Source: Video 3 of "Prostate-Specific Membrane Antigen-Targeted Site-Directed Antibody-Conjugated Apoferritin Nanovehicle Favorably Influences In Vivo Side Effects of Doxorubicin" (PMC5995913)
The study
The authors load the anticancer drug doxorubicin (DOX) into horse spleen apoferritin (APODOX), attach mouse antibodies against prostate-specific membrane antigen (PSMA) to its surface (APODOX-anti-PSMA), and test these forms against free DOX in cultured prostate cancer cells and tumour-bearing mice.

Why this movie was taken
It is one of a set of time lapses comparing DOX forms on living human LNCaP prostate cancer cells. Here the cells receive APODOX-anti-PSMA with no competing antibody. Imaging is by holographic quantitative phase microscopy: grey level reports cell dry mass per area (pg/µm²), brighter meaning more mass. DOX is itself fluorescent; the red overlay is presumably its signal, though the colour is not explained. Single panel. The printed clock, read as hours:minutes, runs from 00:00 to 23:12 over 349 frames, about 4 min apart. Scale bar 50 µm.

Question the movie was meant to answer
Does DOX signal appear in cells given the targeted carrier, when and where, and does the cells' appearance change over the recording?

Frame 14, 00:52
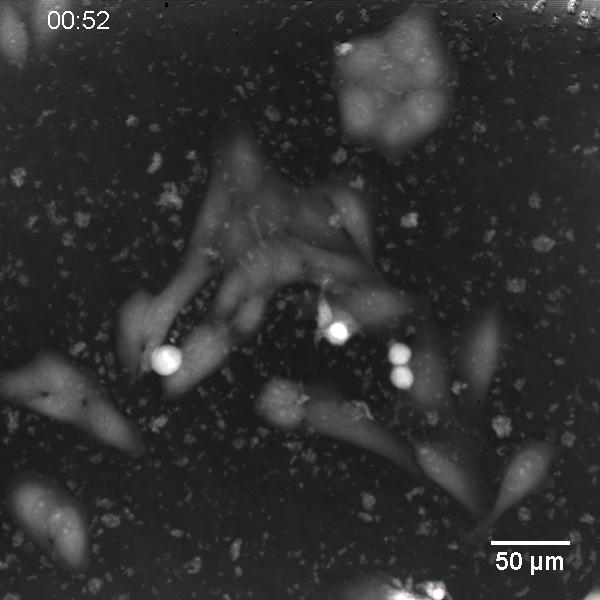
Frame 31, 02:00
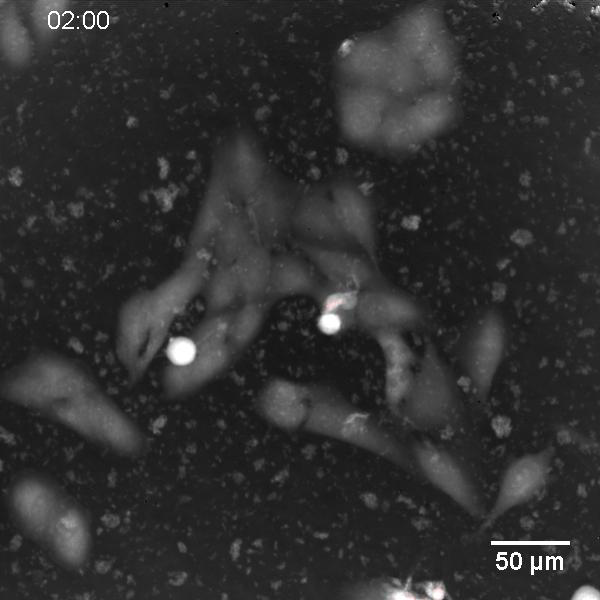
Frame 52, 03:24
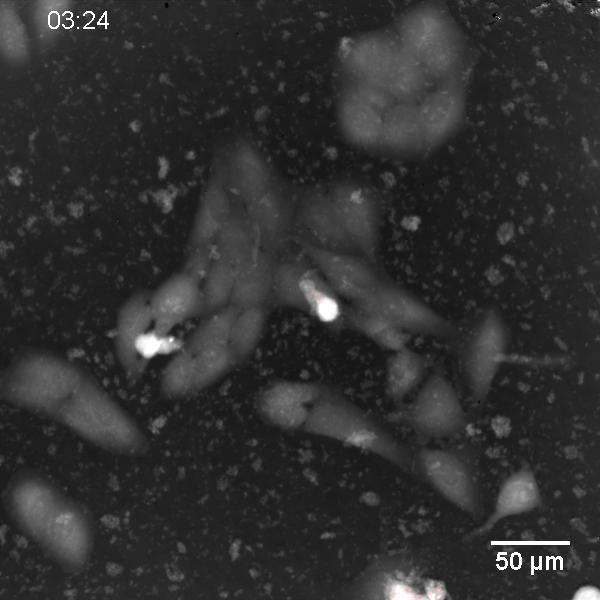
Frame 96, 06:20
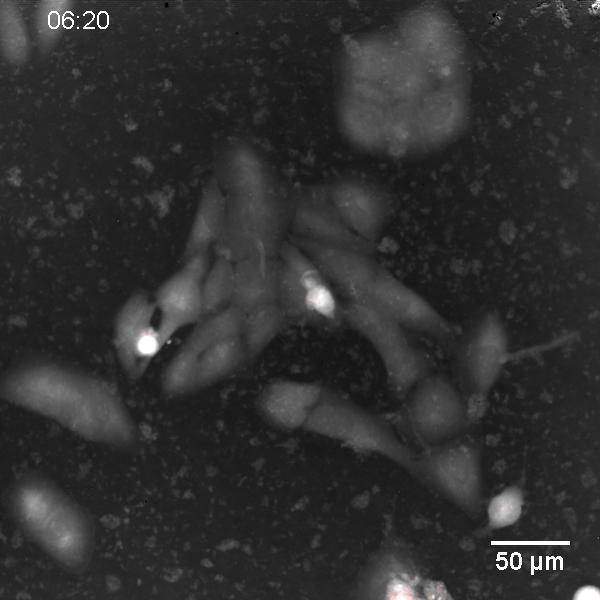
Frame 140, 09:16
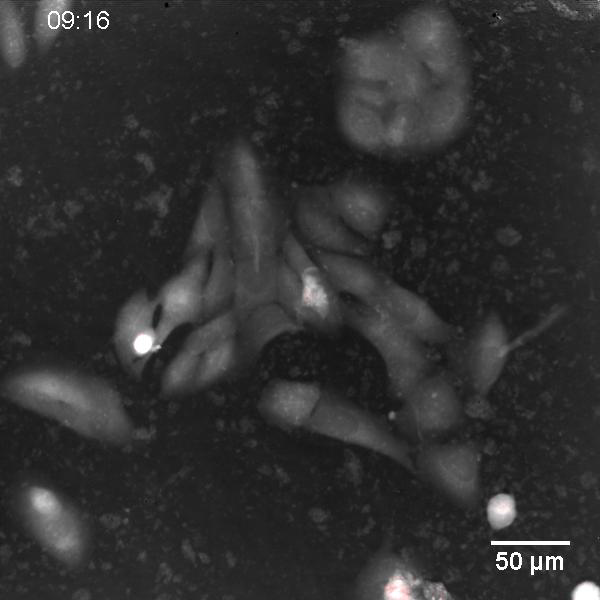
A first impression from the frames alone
Visible mitosis stops after the first hours, long before DOX signal or collapse appears in spread cells. Two cells are already round at the start and divide by 00:44. A third rounds by about 00:36 and breaks up from 02:20. In the following 21 h I see no clear rounding followed by two respreading daughters, and the only later candidate, the lower-right sphere, never divides. The cells stay adherent and motile for about 9 h, so this gap comes before visible death. Established: topoisomerase II poisons activate the G2 checkpoint within hours. Inference: an undetectably small amount of drug may block mitotic entry early, making mitotic entry a more sensitive readout than the overlay. Caveats: three mitoses are few, LNCaP cycle slowly, and no untreated field is available here.

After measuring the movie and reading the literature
Few or no cell divisions completed after first hour
In recordings of prostate cancer cells given doxorubicin in a protein carrier, three divisions were under way or finished by the first hour, and none of the twelve other rounded, possibly dividing cells I followed was seen to divide; with no untreated recording and no DNA marker, neither the drug as cause nor the identity of the later round cells has been tested.

The tests that would settle this claim, an untreated imaged field and a DNA marker, do not exist in these data. What follows is what is seen.

The first reader saw mitoses in the first hour and none later, and proposed that a trace of drug blocks entry into mitosis. In the main movie 1 of 3 early spheres divides cleanly, at 00:36-00:44. One splits at 00:12-00:20 with an unclear outcome. One, already with a metaphase-like plate at 00:12, loses the plate, stays round and blebs at 02:20. Later I find no cleavage into two respreading daughters. Two cells do round later, one cut by the field edge and one at lower right; neither divides. Spheres from frame 146 are collapsing spread cells.

Pooled over Videos 2-5, three completed divisions were seen, all finished or under way within the first hour, and 0 of 12 other round cells divides. Five of the 12 were round at or by 00:12, and seven rounded later. In Video 4 two round at about 04:20-05:35 and die at about 07:28 and 08:44. In Video 2 one rounds slowly and bursts at 06:32, and others last hours and break up. In Video 5 two bleb and a third flattens. These cells were picked by eye, not by a full census.

Failed completion fits better than a clean stop to entry, but this is inference. Several results go against it. Only one of 12 has a clear plate, and the plate score overlaps with controls. Two pass through a two-lobed stage, which could be a reversed cleavage or blebbing. One was already irregular before rounding. The main left sphere shows no red before it dies, so drug in that cell is not shown. Late spheres may be ordinary dying cells, and light stress, field choice and the slow LNCaP cycle remain open.

'Long before DOX signal' is unsafe, since Fig. 1b plots a small signal at 2 h. The source reports uptake, shrinkage and budding, not division. The nearest paper opened, on pixantrone, shows a related drug disturbing mitosis in another way; metaphase arrest and death in mitosis after DNA damage appear in abstracts. This is at most a new case of a known kind.

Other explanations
1) Early block of mitotic entry by low drug (first reader). For: from an assumed doubling of 40-60 h and roughly 50 cells, about 5-8 entries would be expected in 9 h, yet only 2 candidate roundings follow in the main movie. That cell number is rough (automated late count 69 includes debris) and the baseline is assumed. Against: 5 later roundings in Videos 2 and 4, though only two show a faint bar. A partial delay is not excluded. About 0.25.

2) Light or culture stress from imaging every 4 min. For: no untreated imaged control; no red in the main left sphere when it fails. Against: overall collapse time differs between drug forms, but that concerns death, not mitosis. About 0.25.

3) Chance, field choice, slow LNCaP cycle. For: one field per condition, 3 early events. Against: no completed division in the larger Video 2 field either. About 0.2 as the whole account.

4) Late spheres are ordinary dying cells. For: slow onset, red in the Video 4 and lower-right cells, blebbing end, plate score not discriminating. Against: smooth spheres for about 2-3 h in Video 4, whereas clear deaths in the main movie collapse in a few frames with spikes. About 0.4 for the late ones.

These overlap and do not sum to one. 'Long before DOX signal' is unsafe: red is on a few cells by about 02:00 and Fig. 1b(ii) plots a small nonzero signal at 2 h.

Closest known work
Nearest opened: PMC4621998 (read by keyword), pixantrone, a related topoisomerase II-targeting drug. Same: H2B-GFP time lapse every 5 min from drug addition, drug linked to faulty mitosis. Different: aberrant divisions without mitotic checkpoint activation and death after successive divisions, not round cells failing at the first mitosis.

PMC5995913 (opened, source): same recordings, no mitotic readout found.

Abstracts only, not opened: PMC12713330 (damaged cells arrest at metaphase through the spindle checkpoint); PMC11735404 (death in the immediate attempt at division after double-strand breaks); PMC7231051 (topoisomerase II and the G2 decatenation checkpoint); PMC4044692 (review, stress and prolonged mitosis).

What is left as new: only the setting, a small set of round LNCaP cells under apoferritin-doxorubicin in phase movies. Four searches found no paper scoring this, which is a limited search.

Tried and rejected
- Round-object tracker with a local median background timed out; the percentile version links remnants with living cells, so its lengths were not used as mitotic durations.
- Blob tracks: complete for the main movie only. Output was truncated in Video 2 and not printed for Videos 4 and 5, so those three rest on visual sheets; missed short divisions there are possible.
- Plate anisotropy: clear for the main left cell, but clean controls (1.0-2.1) overlap the late spheres (1.1-2.2); Video 5 and one Video 2 sphere are saturated. Went against using it as proof of metaphase.
- Red signal: 0.0 in the main left sphere; went against drug as the shown cause.
- Rate test rejected: no measured baseline, cell count includes debris.
- Video 1 not scored. Call budget is spent, so the missing tracks were not rerun.

